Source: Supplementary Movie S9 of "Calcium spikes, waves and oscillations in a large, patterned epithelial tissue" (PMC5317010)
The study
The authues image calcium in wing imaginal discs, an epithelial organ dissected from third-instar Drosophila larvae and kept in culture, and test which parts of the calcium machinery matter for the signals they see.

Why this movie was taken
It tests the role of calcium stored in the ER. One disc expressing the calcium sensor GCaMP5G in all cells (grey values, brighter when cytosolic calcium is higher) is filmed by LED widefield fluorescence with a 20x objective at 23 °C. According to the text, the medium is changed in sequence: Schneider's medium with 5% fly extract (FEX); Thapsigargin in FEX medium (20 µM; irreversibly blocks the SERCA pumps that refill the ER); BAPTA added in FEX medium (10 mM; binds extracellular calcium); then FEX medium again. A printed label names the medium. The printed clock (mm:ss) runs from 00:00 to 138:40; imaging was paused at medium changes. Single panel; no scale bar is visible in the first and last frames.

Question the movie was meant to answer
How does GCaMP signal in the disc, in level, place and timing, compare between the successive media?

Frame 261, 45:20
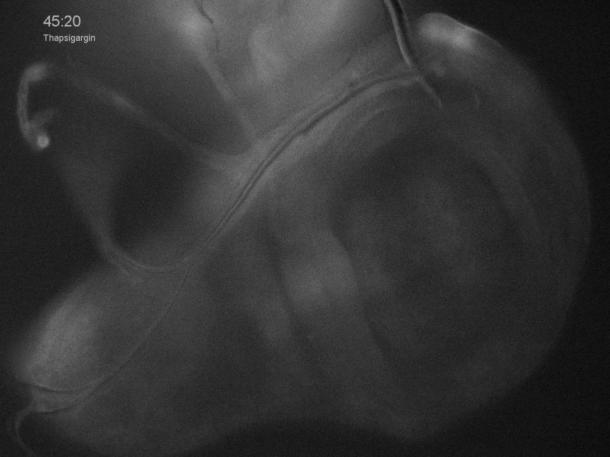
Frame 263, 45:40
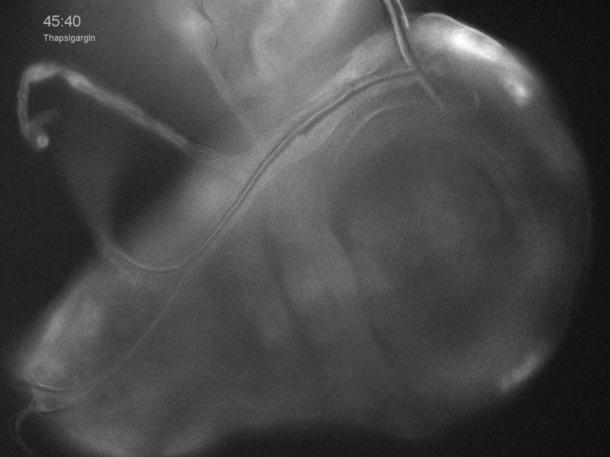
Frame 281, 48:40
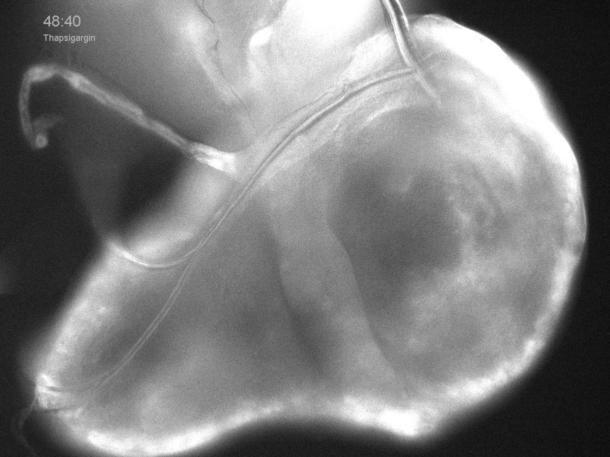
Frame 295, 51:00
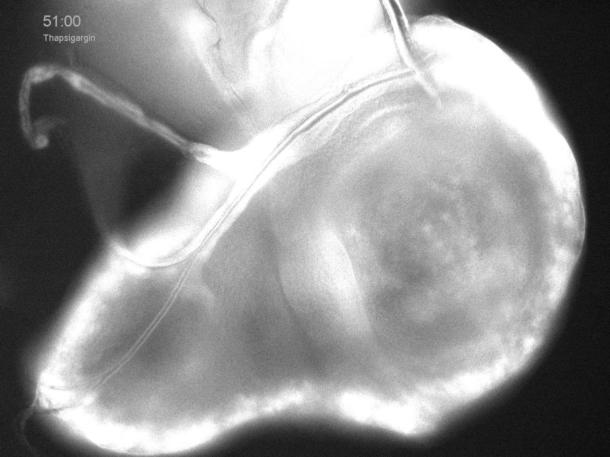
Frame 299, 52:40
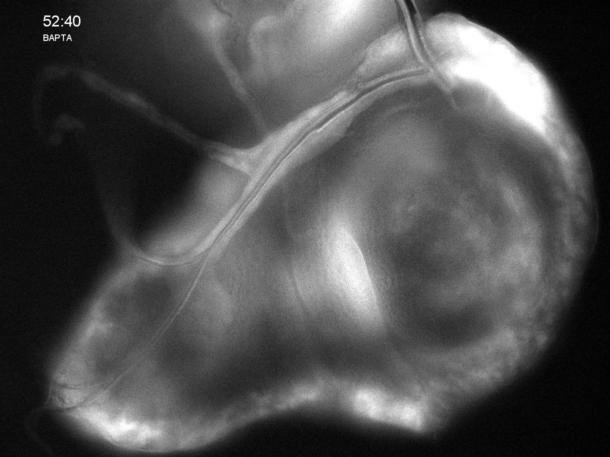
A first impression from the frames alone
An inward calcium front still crosses the pouch minutes into SERCA block. Seen: between 47:00 and 49:40 in thapsigargin, ragged groups of bright cells advance from the outer pouch, nearly enclose the dark centre, and then the centre rises. The front starts on the side where several FEX waves began. Known: thapsigargin stops ER refilling but does not itself remove calcium still in stores. Inference: one last regenerative release through gap junctions may use residual stores, so refilling may be needed to repeat a wave rather than to conduct one. Alternatives are drug arriving later in the centre, or a front of store-operated entry.

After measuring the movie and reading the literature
A calcium front crosses after pump block, then sticks
In one fly wing disc, minutes after a drug that stops cells refilling their internal calcium stores, one more calcium front crosses the pouch at about the speed of a normal wave and in much the same order as the wave just before, but the cells behind it mostly stay bright.

Untested first: no movie or figure gives thapsigargin in calcium-free medium, or with IP3-receptor or gap-junction loss, so the cause of this front cannot be settled. There is one front in one disc.

Thapsigargin blocks the pumps that return calcium to the ER. The paper reports a rise in calcium and an end to waves. The movie shows an ordered transition between the two.

First the rim brightens strongly and the pouch rises smoothly without cell texture, probably in part from out-of-focus light (source inferred). Then, from about 47:00, a sharp ragged front enters from the ventral outer pouch and closes on the centre by about 49:40. The tissue is static and unsaturated, so the front is real.

It resembles a normal wave in part. Its local speed, 0.62 px/s, compares with 0.41-0.62 in three fly-extract waves, though a stricter fit makes it somewhat faster (0.79 against 0.44-0.65). Its order matches the last fly-extract wave (rho 0.78), but that is 1 of 5 waves; the others give 0.45 or less. The match survives removal of radial order (0.71) and only narrowly beats a 30 degree rotation. It arrives about when another wave was due.

Behind it, recovery is mostly lost: 17 of 406 sites had fallen below half of their rise after 80 s, against 269/438, 403/468 and 398/464 in fly-extract waves. Brief dips remain, so recovery is not wholly absent. Isolated patches light up ahead, and the whole pouch is recruited.

I favour a last regenerative release wave running into the thapsigargin plateau, at about even odds. The movie also warns against overreading: when fly-extract medium returns after BAPTA, with stores presumably empty, brightness again enters from the ventral side. Starting side and inward order therefore do not prove store release. The refill is much faster, but it saturates. Cell-by-cell depletion with store-operated entry is the serious rival; drug diffusion is weaker, because the front is sharp and does not slow inward.

The first reader's step, that refilling serves repetition rather than conduction, goes too far. Thapsigargin was filmed for under six minutes, and earlier waves came about 7-11 minutes apart.

The source paper plots only single-position or averaged traces and describes no front. Nearest is the butterfly wing, where thapsigargin raised calcium and halted waves; SERCA knockdown abolishes disc waves. What remains new is the order, speed and lost recovery of the transition. The deciding experiment is thapsigargin in calcium-free medium, or in IP3-receptor or Inx2 knockdown discs.

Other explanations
(1) Ordered store depletion with store-operated entry, cells switching on as their own stores empty: about 27 %. For: sustained plateau, fall on BAPTA, patches ahead of the front, and ventral-side entry on FEX return after BAPTA, when stores are presumably empty (rho 0.65 with the last FEX wave, three time points only). So side and inward order do not prove release. Against: the refill took 20-40 s while the thapsigargin front took minutes; but the refill saturates, and it matches the thapsigargin order only weakly (0.38; 0.41, not the best orientation).
(2) Graded drug access: about 12 %. For: the rim is first. Against: the front is sharp, does not slow inward, and follows radius weakly (rho -0.27).
(3) An ordinary wave passing before inhibition took hold: about 9 %. Against: recovery is already mostly missing behind the front.
(4) Artefact (focus, scaling, glare): about 2 % for the front. Phase A is probably partly out-of-focus or peripodial light (inference).

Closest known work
Nearest: PMC4445562 (opened, passages). Thapsigargin in butterfly pupal wings raised calcium about 7 min after injection and halted spontaneous waves. Same: acute rise and arrest in a wing epithelium. Left as new: the spatial order, speed and lost recovery of the transitional front; its movie was not viewed, so a front there is not excluded.
PMC4980486 (opened, passages): same tissue; waves need IP3 receptor, SERCA and Inx2; SERCA RNAi abolishes them. Differs: chronic loss, no acute transition.
PMC8601605 (opened, passages): disc-wave model with release, SERCA and gap junctions; no thapsigargin found.
PMC13456486 (listing only): islet waves and ER stores.

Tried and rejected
Saturation, drift and duplicated frames: rejected as cause. My first recovery measure (0.04) cut off late-peaking sites; redone with complete windows, the difference held (median largest dip 0.09 at 80 s). Shared geometry: the match with the last FEX wave survived rotation, mirror and ring removal, but narrowly against a 30 degree turn, and the match does not extend to all waves. Amplitude maps: no correlation. Post-washout waves: not judged, because much of the disc is saturated. Absolute speed: pixel size unverified, so px/s only.

